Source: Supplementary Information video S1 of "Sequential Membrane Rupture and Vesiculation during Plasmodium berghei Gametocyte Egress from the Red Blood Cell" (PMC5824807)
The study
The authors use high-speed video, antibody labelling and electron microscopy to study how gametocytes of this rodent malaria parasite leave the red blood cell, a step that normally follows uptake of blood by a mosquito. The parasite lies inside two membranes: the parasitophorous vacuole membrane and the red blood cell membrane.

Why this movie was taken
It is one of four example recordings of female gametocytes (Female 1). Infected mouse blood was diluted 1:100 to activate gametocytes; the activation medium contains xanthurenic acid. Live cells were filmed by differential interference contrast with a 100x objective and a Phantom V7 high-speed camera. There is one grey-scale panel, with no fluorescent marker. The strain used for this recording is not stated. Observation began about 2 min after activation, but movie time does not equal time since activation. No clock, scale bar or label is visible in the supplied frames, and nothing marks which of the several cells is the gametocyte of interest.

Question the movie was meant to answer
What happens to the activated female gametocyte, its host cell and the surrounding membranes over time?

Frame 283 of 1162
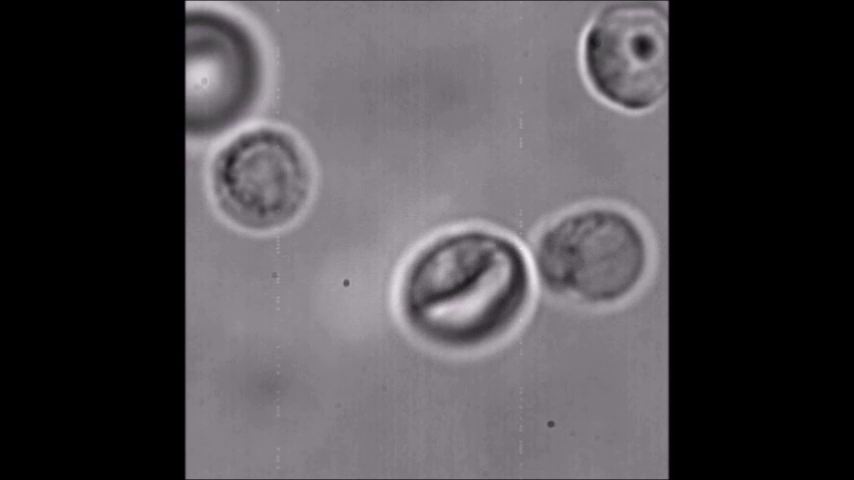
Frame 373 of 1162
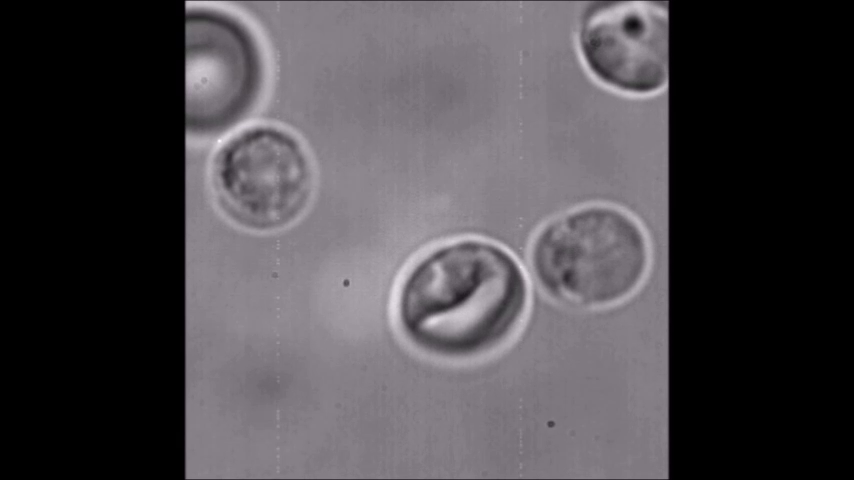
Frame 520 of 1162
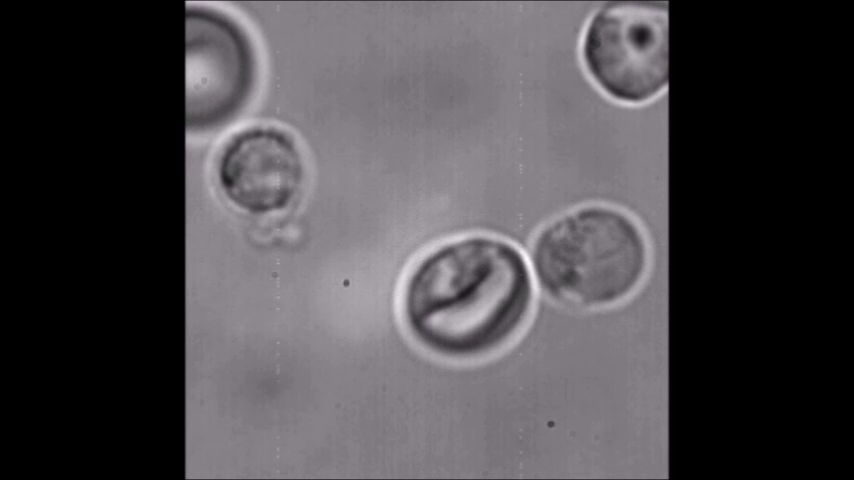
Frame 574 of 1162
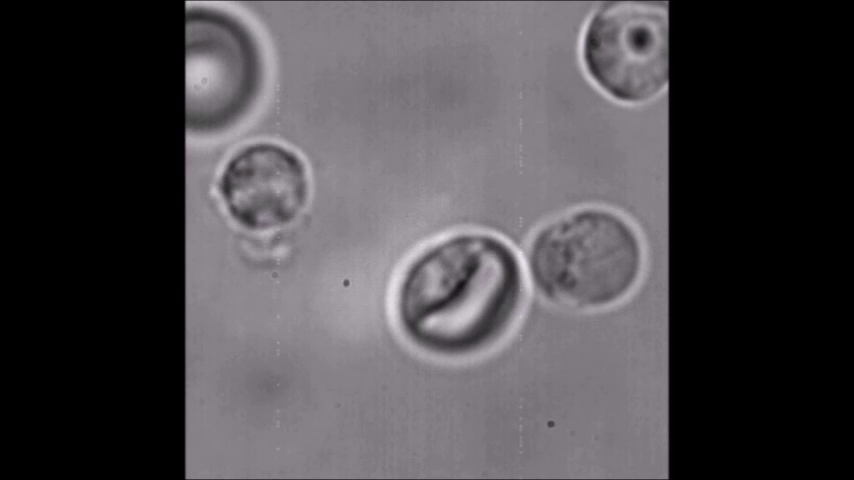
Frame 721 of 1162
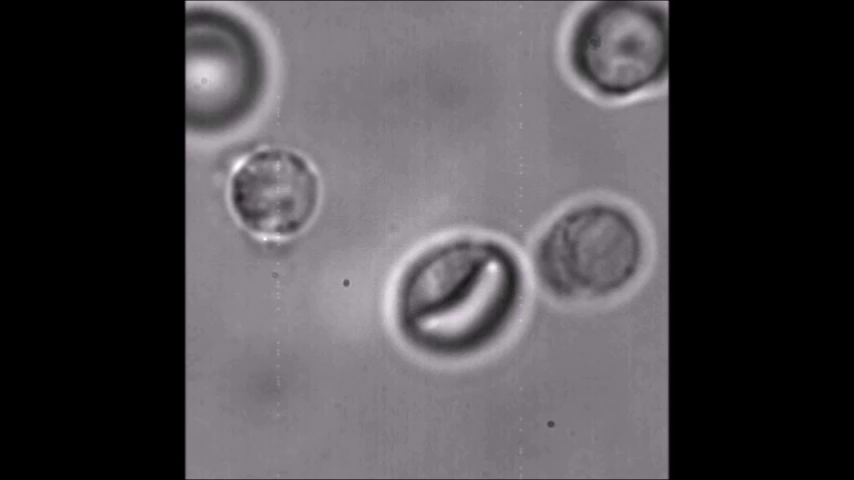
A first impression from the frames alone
Host envelope opens at one site, and a pale, tethered lobe emerges there as the remaining rim draws in. Seen: the offset rim is closed until about frame 445, per the notes. It has one gap by 447, and by 465 it is gone as a separate outline while a small lobe hangs from the gap. The lobe becomes a short row of lobes by 498-531. No swelling precedes the gap, and the parasite does not squeeze through it. Established: two membranes enclose the parasite, and the vacuole membrane usually breaks first. Inference: the lobe may be vesiculated vacuole membrane expelled through a single stable pore while the host membrane recoils, instead of an everted flap of host membrane. The lobe appears at the pore itself, almost as soon as it opens, which favours preformed material leaving, but does not prove it.

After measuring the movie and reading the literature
Red cell opens once and spills membrane blobs
In this one malaria-infected cell the host envelope opens at one visible spot and a tethered pale blob comes out about a third of a second later, an event the source paper already shows for this very cell and explains as vacuole-membrane vesicles leaving through a single pore.

What cannot be settled comes first. This movie has no membrane or content marker and one focal plane, so what the lobe is made of, why the rim fades and whether a second opening exists are untested. Everything measured below is one cell.

A female Plasmodium berghei gametocyte must leave through two membranes, its vacuole and the red cell. The first reader saw the envelope open at one site, a pale tethered lobe appear there and the remaining rim draw in.

The opening is real. The rim is complete at frame 445 and broken at 447 in one sector, opposite the touching uninfected cell: brightness there falls from +27 to +4 and -1 while neighbouring sectors hold. There is no cut. A bead appears at the gap at 457-459, brightens until about 475 and gains further tethered beads. The delay is about a third of a second if playback is real time.

The drawing-in is not confirmed. In the lower sector the rim falls from 33.5 to 3.8 between 445 and 465, while its radius drifts outward, from 47.5 to 53 px; a separate edge brightens at the parasite surface. Focus was drifting, so I added a control: over the same frames a neighbouring cell's rim goes only from 30.4 to 26.1 on one side and rises on the other. Focus-matched frames agree. Against this, one sector moved about 4 px inward before vanishing, later radii are erratic, and an outline in S2 disappears and returns. Earlier swelling could not be tested.

Of five other movies opened, one (S4a) clearly shows material streaming from one site, two (S2, S3) show the parasite sliding out, and two (S6, S8) were not scored. S4a's rim also fades, but its two neighbours disagree, so it is not counted.

The paper reports this event. Figure 1c is this cell at 15.56 s, captioned as vacuole-membrane vesicles extruded through a single pore. Labelled cells show single host-membrane openings, and one shows SEP1 vesicles passing through such a gap; the model draws it. Host-membrane vesicles also form, so a mixed lobe remains possible. A single opening is also known for P. falciparum.

So the vesicle half of the interpretation is well supported, though by other cells' labels, and is already published for this cell; the recoil half is not supported. What remains is a fading rim in one cell, whose cause a soluble host-cell marker with a membrane label would test. I score it low.

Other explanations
(1) Everted or curled host-membrane flap. For: starts at the lip, tethered; the paper reports slight thickening at pores (Fig. 3c,d). Against: it is a bead beyond the lip, and a labelled equivalent carries the vacuole marker. About 12% as main component.
(2) Host-membrane vesicle from the pore edge. For: TER-119 vesicles occur after egress, and Fig. 3d (top) shows opening with simultaneous vesiculation. Against: most of the rim is still traceable when the bead forms. Included in the mixed-lobe doubt.
(3) Bleb of the parasite itself: no separate evidence; the parasite remains round. About 5%.
(4) Focus artefact: rejected for the gap (neighbouring sectors unchanged) and for most of the rim fading (neighbour cell rim 30.4 -> 26.1 while target goes 33.5 -> 3.8). Against this rejection: in S2 the outline nearly disappears at 120-136 and returns at 140, so rim visibility is a weak sign by itself.
(5) Elastic recoil: lower sectors show no inward shift, but one sector moved ~4 px inward, and a thin sheet joining the bright inner edge between saved frames is not excluded. About 35%.

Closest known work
PMC5824807 (opened, the source): same cell, same event, same reading. Left over: only the gap-to-lobe delay (10-12 frames) and rim fading without clear shrinkage, in 1 cell. PMC4194377 (opened, passages): live P. falciparum gametes leave through a single opening in the WGA-stained red cell membrane in at least 50 events; same single opening, different species, no vesicle extrusion in the passages read. PMC8853644 (opened, passages): P. falciparum male egress through a frequently single pore; cites the source for vacuole vesiculation. PMC5104695 (opened, passages): MTRAP needed for vacuole-membrane disruption; no extruded vesicles in the passages read. PMC7349110 and PMC6766862: search entries only.

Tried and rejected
Circle fit for pre-pore swelling: unstable with focus. Splice or duplicate: none near 445-475. First S2 and S3 crops missed the cell and were redone. Lobe area by threshold counts rim before ~457 and flips when beads merge, so only peak excess is used. Rim recoil: radial profiles do not support it in lower sectors; one sector moves ~4 px inward. S4a repeat of rim fading: target rim 12.7 at 1021, 8.9 at 1024, 6.1 at 1027 and 5.1 at 1030, after which the peak sits at the inner edge. But of 2 neighbours, one halo holds (38.4 -> 34.7) and the other drops (9.5 -> 1.8) at the same frames, and the cell shifts, so it does not count as a repeat.

